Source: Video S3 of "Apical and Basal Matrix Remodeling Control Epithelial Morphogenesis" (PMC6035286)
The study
The authors examine how the wing, leg and haltere of Drosophila take shape in the first hours after puparium formation (APF), using live imaging, fixed samples, and genetic and drug treatments.

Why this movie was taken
It is part of the high-magnification description of untreated wing epithelium. A wing disc expressing E-cadherin-GFP (single channel, white; marks adherens junctions and so the apical cell outlines) was dissected from the puparium, cultured ex vivo and filmed by confocal microscopy from 4 h 30 min APF. One panel shows apical sections. The methods give one stack about every 5 min; the file has 7 frames and the printed clock runs from 00:00 to 00:30, which fits hours:minutes, though the units are not labelled. The caption gives the scale bar as 5 µm; no value is printed in the frames. The proximal-distal and anterior-posterior axes are not marked, and the position within the wing is not stated.

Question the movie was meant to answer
How do individual epithelial cells behave in the plane of the wing at this stage, in their outlines and in their contacts with neighbours?

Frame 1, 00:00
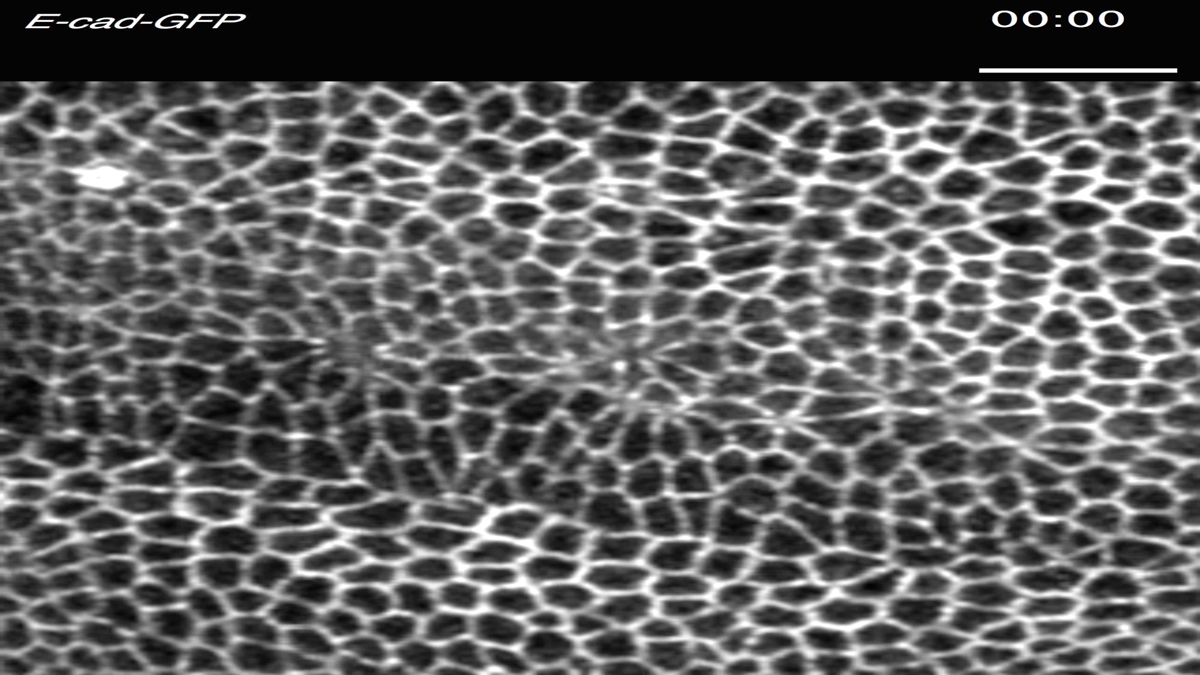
By this stage the wing pouch has folded into two flat layers meeting at a sharp crease (PMC11637009), and each layer is a single sheet of epithelial cells joined near their apices by belts of E-cadherin. These belts are coupled to actomyosin, so each contact both holds neighbours together and bears tension. Known work shows that in the first hours after puparium formation the everting wing elongates and flattens, while its tall, crowded cells shorten and spread. In principle, a sheet can lengthen if its cells stretch, exchange neighbours, divide in an oriented way, or widen apically as they lose height. Following outlines and contacts for half an hour can help tell these apart.

For now the sheet is intact and tightly packed: E-cadherin forms a continuous mesh around small, irregular polygons of unequal apical area. Many cells look longer along one shared direction, but the lettering looks stretched the same way, so their true elongation is uncertain. Cells in a band through the middle lie at other angles, and some taper toward hazy, speckled foci where many junctions converge. These could be rosettes, in which several cells share a vertex, or local folding. Elsewhere, very short contacts and a few tiny apices are candidates for neighbour exchange or cell loss, but one frame cannot show whether they are growing, shrinking or stable.

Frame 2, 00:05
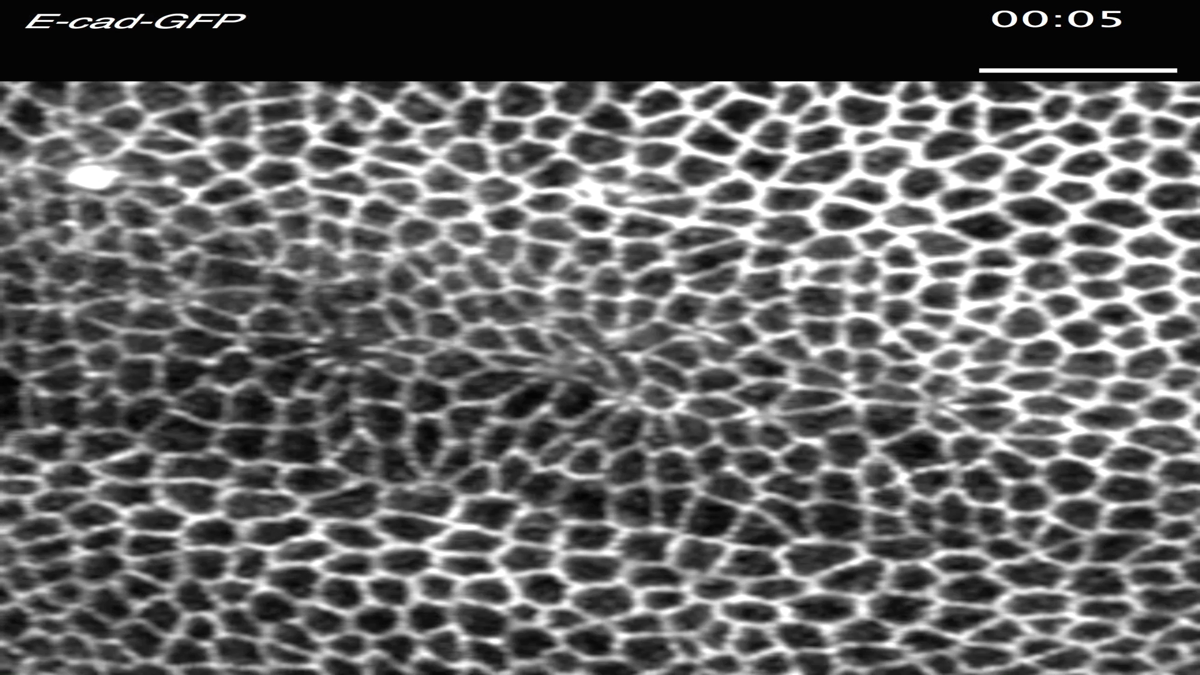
Over these five minutes the wing cells mostly keep their neighbours while the sheet moves as a connected layer. On the brightly labelled flank, recognisable cells shift together by most of a cell length, and their polygons and contacts largely persist. Cells at the opposite end move less, so the motion is not uniform. Real in-plane deformation could cause this, but so could drift or tilt of the cultured disc.

The change in form is greatest in the central band. Cells that had stood across the common direction look shorter and less sharply tapered, and the central convergence of junctions has shifted and spread. Such quick change across many cells fits local bending, or a changed optical level through a curved surface, better than a stable rosette, though neighbour exchange is not excluded.

One tiny apex persists on the bright flank, but its opening has shrunk by roughly a quarter to a half while the cells around it have not shrunk consistently. It is a candidate for apical constriction, although loss is unproven. The stronger E-cadherin signal there may reflect focus rather than junction growth, and would itself make a small opening look narrower.

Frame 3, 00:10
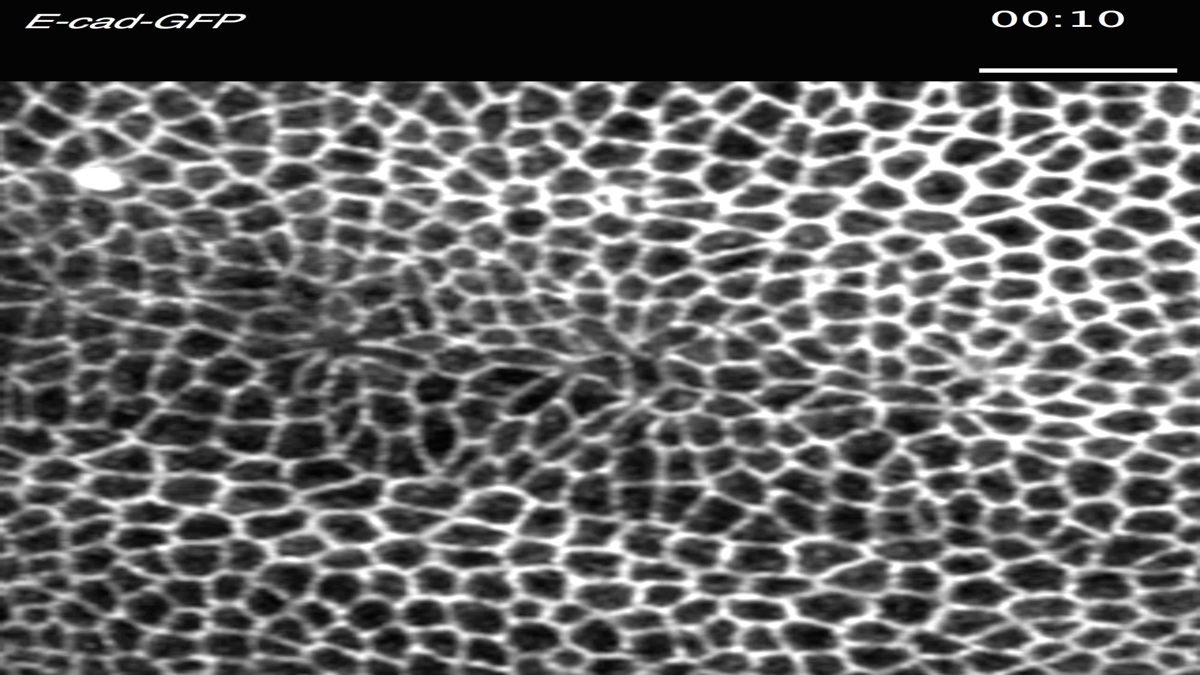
Two small neighbouring cells on the brightly labelled flank are losing their apices. At 00:05 both had clear dark centres; now both are pale, one is down to about two-thirds of its area, and the cells around them have begun to point inward. The surface could be dipping out of the imaged level, but the ring of neighbours stays sharply outlined as it closes in, which fits apical constriction or early extrusion better.

The flank as a whole moves back by about half a cell length along the common long direction, undoing most of the shift of the previous five minutes. Its cells largely keep their contacts, so the layer stays connected, but a movement that reverses this soon is more likely sway or tilt of the cultured disc than growth in one direction. The tiny apex farther along the flank remains enclosed by the same cells and looks slightly smaller, but has not disappeared.

In the central band, two dim convergence points are now sharper, with tapered cells arranged around them, and some cells that were hazy beside the middle convergence have become distinct polygons. Dim centres with radial neighbours probably mark shallow pits or a fold in a curved sheet, though multicellular rosettes remain possible.

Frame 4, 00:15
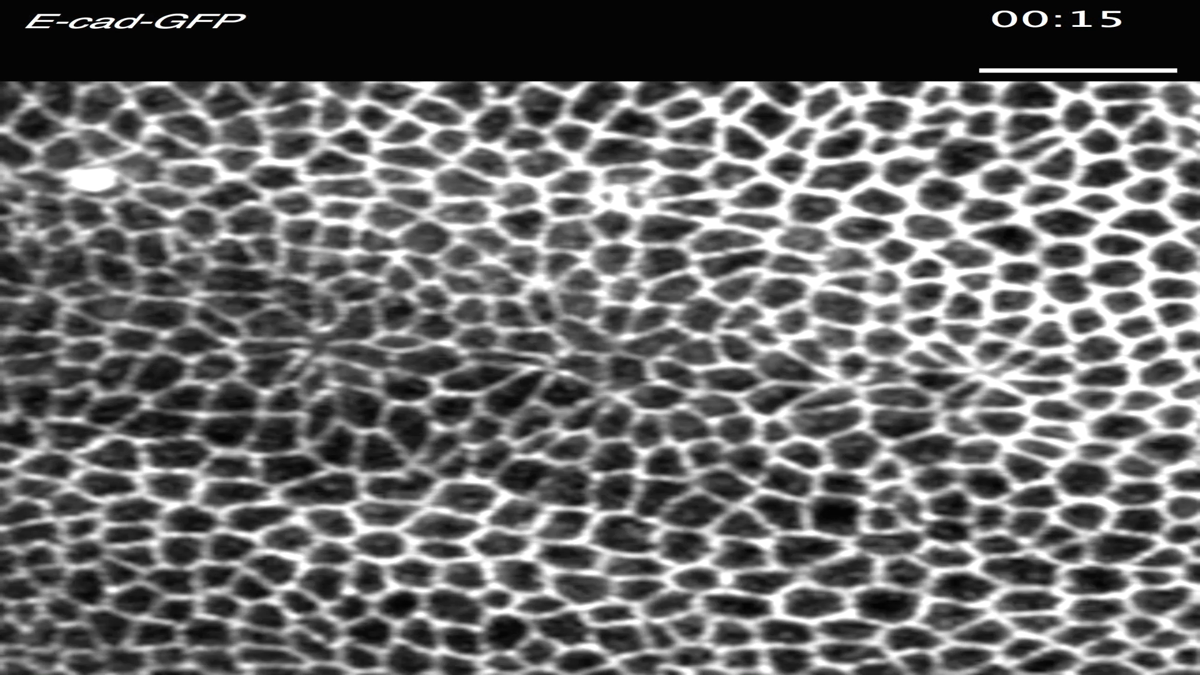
Three cells on the brightly labelled flank lose their apices from view, and their neighbours close over the places they held. The two pale apices seen at 00:10 are gone, and about eight cells now taper to one bright shared vertex, so a rosette has formed here. Nearer the middle, a third cell that was still clearly outlined at 00:10 has also vanished within five minutes, and cells that lay on opposite sides of it now converge on a second bright vertex. Adherens junctions are therefore being remodelled, not just carried along. Cells constricting apically, perhaps before leaving the sheet, would do this. Sinking below the imaged level is possible, but would not by itself bring the neighbours' junctions together so cleanly. E-cadherin alone cannot show whether the cell bodies remain beneath.

In the central band the change is milder. A dark cell that stood across the common long axis becomes shorter and wider, yet stays bordered by the same recognisable cells, while nearby rows shift together by roughly half a cell. Of the two dim convergence points, one has largely opened into ordinary polygons and the other has narrowed to a smaller meeting point. A shallow fold moving relative to the imaged level could expose some apices here, though real bending could contribute.

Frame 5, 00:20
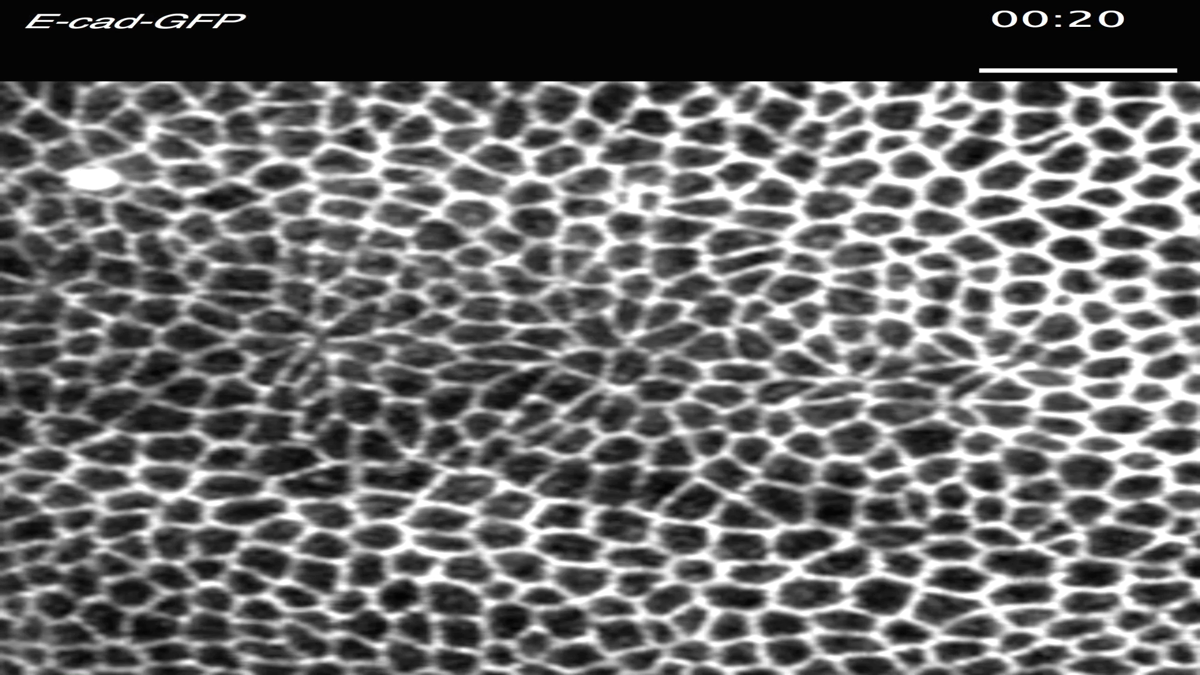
The new rosette on the brightly labelled flank holds for these five minutes. The same ring of cells still tapers into its bright vertex, and none of the three apices lost at 00:15 visibly returns. The earliest sign of release is a wedge-shaped cell in the ring: it had been squeezed to about 60% of its starting area by 00:15 and now widens, with a paler tip reaching toward the vertex. That tip is probably the wedge cell moving into the vacated place, though a remnant of a lost cell beside it is not excluded. The second vertex, nearer the middle, also persists.

The tiny apex elsewhere on this flank is paused, still enclosed by the same cells and with an opening about half of that at 00:00. It is not closing steadily.

In the central band the relaxation continues: the cells that became distinct beside the middle convergence keep their full, sharply outlined apices. Just below them, narrow wedges still meet at a shared point, and the convergence farther from the bright flank also keeps its tapered ring. The convergences lie roughly in a row along the common long direction. A shallow, uneven fold could align them, and so could a line of raised tension.

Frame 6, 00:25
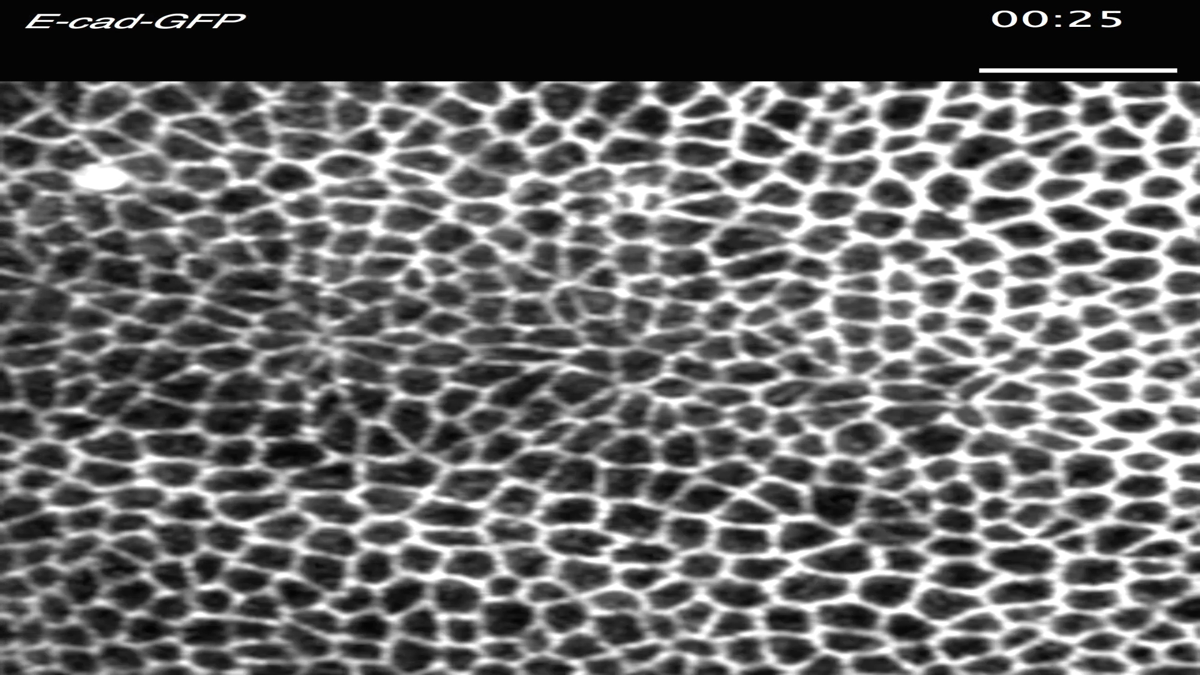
The rosette on the brightly labelled flank begins to loosen from one side. The wedge-shaped cell that was squeezed at 00:15 broadens again to at least its starting area, and its dark apex now extends into the place that the two lost apices had occupied. It comes to lie against ring cells that one of those apices had separated it from at 00:05. This is how a rosette can resolve, with one cell advancing into the shared vertex and gaining new contacts, but here it follows the loss of apices rather than a simple swap among four cells. The other slender cells still taper toward the vertex, so resolution is only partial.

Farther along the flank, the tiny apex shrinks sharply after its pause. Its opening falls to about a third of that at 00:20 and is now a narrow dark slit, with the same neighbours around it.

The central band changes little by comparison. Cells beside the opened middle convergence keep their arrangement and roughly their areas, narrow wedges still meet just below them, and the convergence farther from the bright flank still gathers tapered cells. The convergences are therefore not opening or closing in step, so at least part of the change is local to small groups of cells.

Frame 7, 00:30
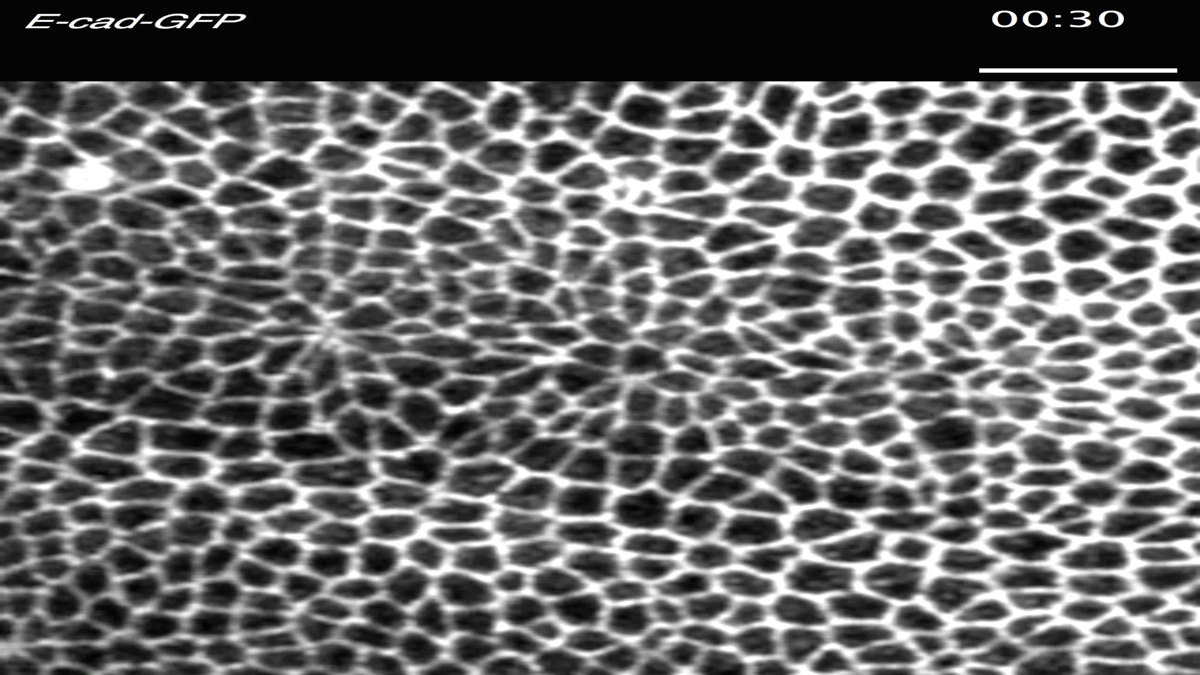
A further apex closes on the brightly labelled flank. The tiny one was still a dark slit at 00:25 and is now barely a speck in bright E-cadherin signal, with the same neighbours surrounding it. The cell is probably closing its apex before leaving the sheet, but saturated signal could hide a remnant, and the movie ends without showing its fate.

The rosette nearby loosens further. The former wedge cell is now a full, rounded polygon, its slender neighbours are wider, and it lies broadly against cells across the old centre, where the lost apices had been. At the second vertex, nearer the middle, cells from opposite sides of the vanished cell now face each other across a short shared junction. Contacts around these sites have therefore changed since 00:05. The convergence farthest from the bright flank goes the other way: its centre, hazy at the start, is now a sharp, bright meeting point.

Across the half hour, the flanks on either side of the row of convergences have drawn 5 to 10% closer, gradually and almost entirely within the central band. Local loss of apices and a steepening fold could each draw them together. I see no clear division or completed four-cell exchange, though five-minute sampling and shifting focus could hide some.

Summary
The early pupal wing is an epithelium whose E-cadherin junctions, normally coupled to actomyosin, hold cells together while passing tension between them. Known work shows that the wing elongates and flattens at this stage, and that cell rearrangement is a major contributor to its eversion (PMC11637009). Here the sheet stays sealed while small groups of cells rearrange. The bright flank first sways one way and then back (00:00 to 00:10), which is probably disc movement. Two neighbouring apices there pale by 00:10 and are gone by 00:15, leaving about eight cells around one bright vertex. A third apex, nearer the middle, vanishes between 00:10 and 00:15. From 00:20 to 00:30 a squeezed cell widens into the flank rosette and partly resolves it. In the central band, hazy cells become distinct by 00:15 and stay so, while the convergence farthest from the bright flank tightens to a point. A tiny apex closes by 00:30. Meanwhile the two flanks draw 5 to 10% closer across the row of convergences.

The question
Yes, in good part. Many cells keep their neighbours while their outlines change within five minutes. At a few sites contacts do change: apices disappear, the surrounding cells gather into a rosette (00:15), and one ring cell then spreads into the gap and meets cells it had been separated from (00:25 to 00:30). The neighbour change therefore comes through loss of apices from view, followed by partial rosette resolution. I could not follow a complete four-cell exchange, and five-minute sampling could hide one. I saw no clear division. The stretched frame and unmarked axes prevent a verdict on cell elongation or its direction.

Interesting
Three apices vanish close together and along the same row, two of them side by side. Their neighbours' junctions meet where they were, so I am fairly confident of the change in contacts. I am less sure whether the cells leave, or only constrict or sink, since the imaged level shifts. Imaging in depth with a membrane marker and a caspase reporter would separate these.

The narrowing is gradual and lies almost entirely in the central band, while the regions beside it do not narrow. Tilt of the whole disc would not explain that. It could be true convergence by apex loss and rearrangement, or a fold steepening along the row, for example at a patterned boundary of high tension. I am confident of the narrowing, but not of its cause. Reconstructing the surface would reveal a fold, and laser cuts would test tension.

Bright E-cadherin clusters at one site among otherwise ordinary cells, weakly at 00:00 and strongly from 00:10. From then on it forms a thick contact between two narrow apices, which could be constricting cells or a recently divided pair. The persistence is sure, the identity is not. A membrane marker and a myosin reporter, followed for longer, would tell.

